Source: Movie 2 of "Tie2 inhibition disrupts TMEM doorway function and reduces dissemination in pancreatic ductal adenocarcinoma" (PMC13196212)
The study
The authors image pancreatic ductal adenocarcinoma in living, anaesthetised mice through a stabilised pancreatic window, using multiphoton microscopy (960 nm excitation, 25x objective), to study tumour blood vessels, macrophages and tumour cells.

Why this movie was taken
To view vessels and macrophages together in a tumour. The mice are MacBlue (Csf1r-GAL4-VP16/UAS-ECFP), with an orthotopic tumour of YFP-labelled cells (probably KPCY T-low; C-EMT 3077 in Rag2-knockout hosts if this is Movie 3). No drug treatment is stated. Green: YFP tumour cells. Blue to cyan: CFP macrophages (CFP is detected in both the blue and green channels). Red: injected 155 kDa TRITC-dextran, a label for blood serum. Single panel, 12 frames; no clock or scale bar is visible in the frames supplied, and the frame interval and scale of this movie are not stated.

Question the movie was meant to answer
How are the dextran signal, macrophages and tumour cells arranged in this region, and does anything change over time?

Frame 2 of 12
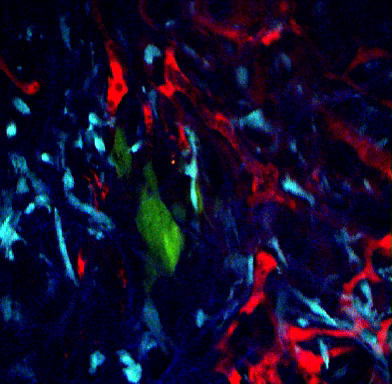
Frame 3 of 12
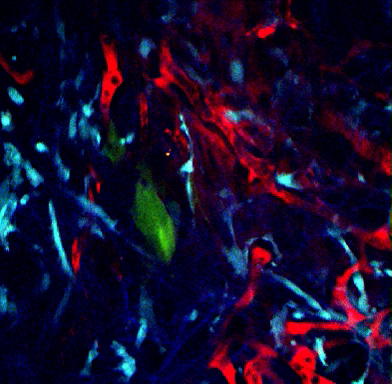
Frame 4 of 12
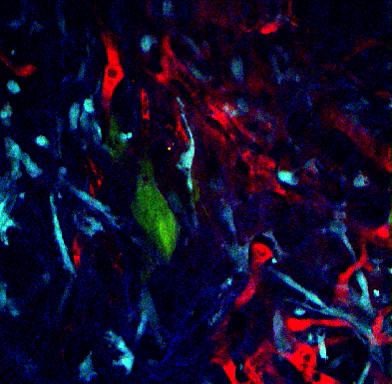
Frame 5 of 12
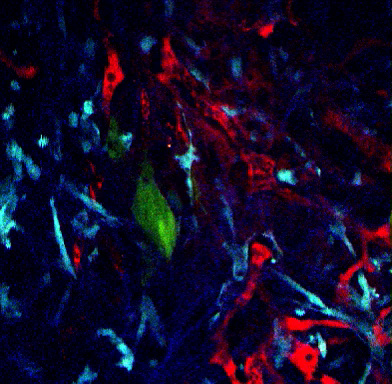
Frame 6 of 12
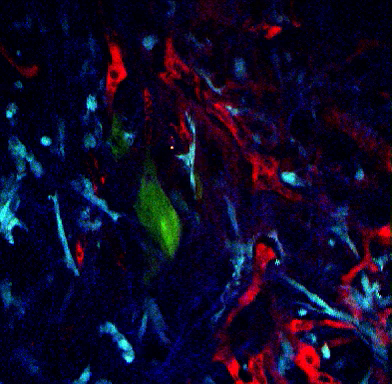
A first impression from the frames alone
Single localized serum burst that clears within a few frames. Seen: dextran haze and streaks appear around one stretch of the channel in frame 3, linger through frame 5 and are gone by about frame 7, while distant tissue changes little. Known: transient focal openings that release 155 kDa dextran were reported through this kind of window in KPCY tumours (PMC9198798). Inference: brief opening of the wall, then drainage or dilution. The tissue shift in frame 3 leaves one serious rival: a neighbouring capillary bed filling or entering the plane, because some streaks look like thin parallel lines.

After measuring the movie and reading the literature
Brief local dye leak from tumour vessel
In a mouse pancreatic tumour, blood dye suddenly appears around one stretch of vessel and fades over about 12 minutes, which is the very event that the source paper already shows and plots in its Figure 1B.

What cannot be tested comes first: these files carry no endothelial label and no z-stack, so nobody can prove from them whether the dextran left the vessel. That is one event, in one movie.

The event itself is clear. Dextran of 155 kDa normally stays in blood. With frames aligned on the cell channels alone, red outside bright vessels within 20 px of one point on the diagonal channel jumps from 15.9 to 88.3 at frame 3, then falls through 66.0, 53.7 and 38.3 to 17.1 at frame 7. The rise weakens with distance. Of 11 frame-to-frame steps, only this one shows such a rise: 78.4 on a smoothed scale, against at most 7.7 in the others. The haze lasts through frame 6, longer than first stated.

Its meaning is less certain. A brief leak fits best, at about 70 percent: there is one centre, three other vessels do not brighten, and red rises 3.4-fold even in the gaps between streaks. Several measurements go against it. The tissue shifts at frame 3, and cell structure changes at 3 of 5 distant sites. The channel itself brightens. The streaks follow lines already faintly visible in frames 1 and 2, with texture correlation about 0.5 against a null limit of 0.15. The match makes a new plane less likely, but leaves open that narrow parallel vessels filled briefly, or that leaked dextran ran along matrix tracks. How it clears, and whether a macrophage caused it, is untested.

Of three other movies, one repeats the pattern. Movie 1 has a burst of 165 on the same kind of test, without image shift. It is not purely local, however: other vessels rise from 106 to 150, and one becomes uniformly bright. My first control boxes missed this. The remaining two movies cannot answer the question.

The source paper already contains the finding. Figure 1B shows this field, points an arrow at this event and plots its time course at about 3 minutes per frame; my trace correlates with values read from that plot at r = 0.94. The text describes a transient opening beside a macrophage and cites Movie 2. An earlier paper using this type of window reported the same behaviour in 2 of 6 KPCY mice and 0 of 5 tumour-free mice. Nothing in the assigned finding is new.

A side point: one CFP cell beside the burst shrinks from 282 to 45 px between frames 2 and 4, second most of 29 cells, but three distant cells vanish fully by frame 6. It may simply have left the plane. Z-stacks through several bursts, with labelled endothelium, would settle both questions.

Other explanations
1) Narrow, poorly perfused parallel vessels briefly filling with serum: about 17 percent. For: streaks follow pre-existing faint lines, the parallel line above, and brightening of the channel itself. In MOESM1 the burst also coincides with a serum-bright distant vessel, so flow or haematocrit changes can accompany such events. Against: a spot 27 px from the channel goes 2 to 62, and gaps between streaks rise 3.4-fold; blur from bright neighbours could give part of that. 2) A capillary bed moving into the plane: about 11 percent. For: shift and loss of structural correlation at frame 3. Against: pre-existing texture matches, so the same structures were in view before; the position stays shifted through frame 10 while haze decays; the structural change is field-wide but the haze is local. 3) Display scaling, bleaching or splicing: about 2 percent; far rings are steady. The streaks may instead be matrix tracks carrying leaked dextran; these data cannot separate that from rival 1.

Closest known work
PMC13196212, opened: the same event, reported and plotted; nothing in the assigned finding is left as new. PMC9198798, opened: same type of window, KPCY pancreas, 155 kDa dextran, transient local opening with rapid clearance in 2 of 6 tumour mice and 0 of 5 tumour-free mice; differs in having no macrophage reporter, and leaves the TMEM link for further study. PMC4560669 (Harney 2015, mammary tumours), could not be opened; known only from its citation in PMC9198798. PMC12399421, not opened, search abstract only.

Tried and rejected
Global gain or display change: rejected, far rings and three other vessels do not rise. Lateral shift alone: rejected, it persists to frame 10 while haze decays. Ordinary frame-to-frame noise: rejected, 78.4 against at most 7.7 in the other 10 steps. My own earlier claim that control vessels in MOESM1 were little changed: withdrawn; two small boxes missed a vessel that brightened strongly. My earlier use of smoother texture in frame 3 as evidence against capillaries: weakened, because the streaks coincide with pre-existing lines. Macrophage contraction as a firm finding: rejected. Burst detection in MOESM4: not selective.

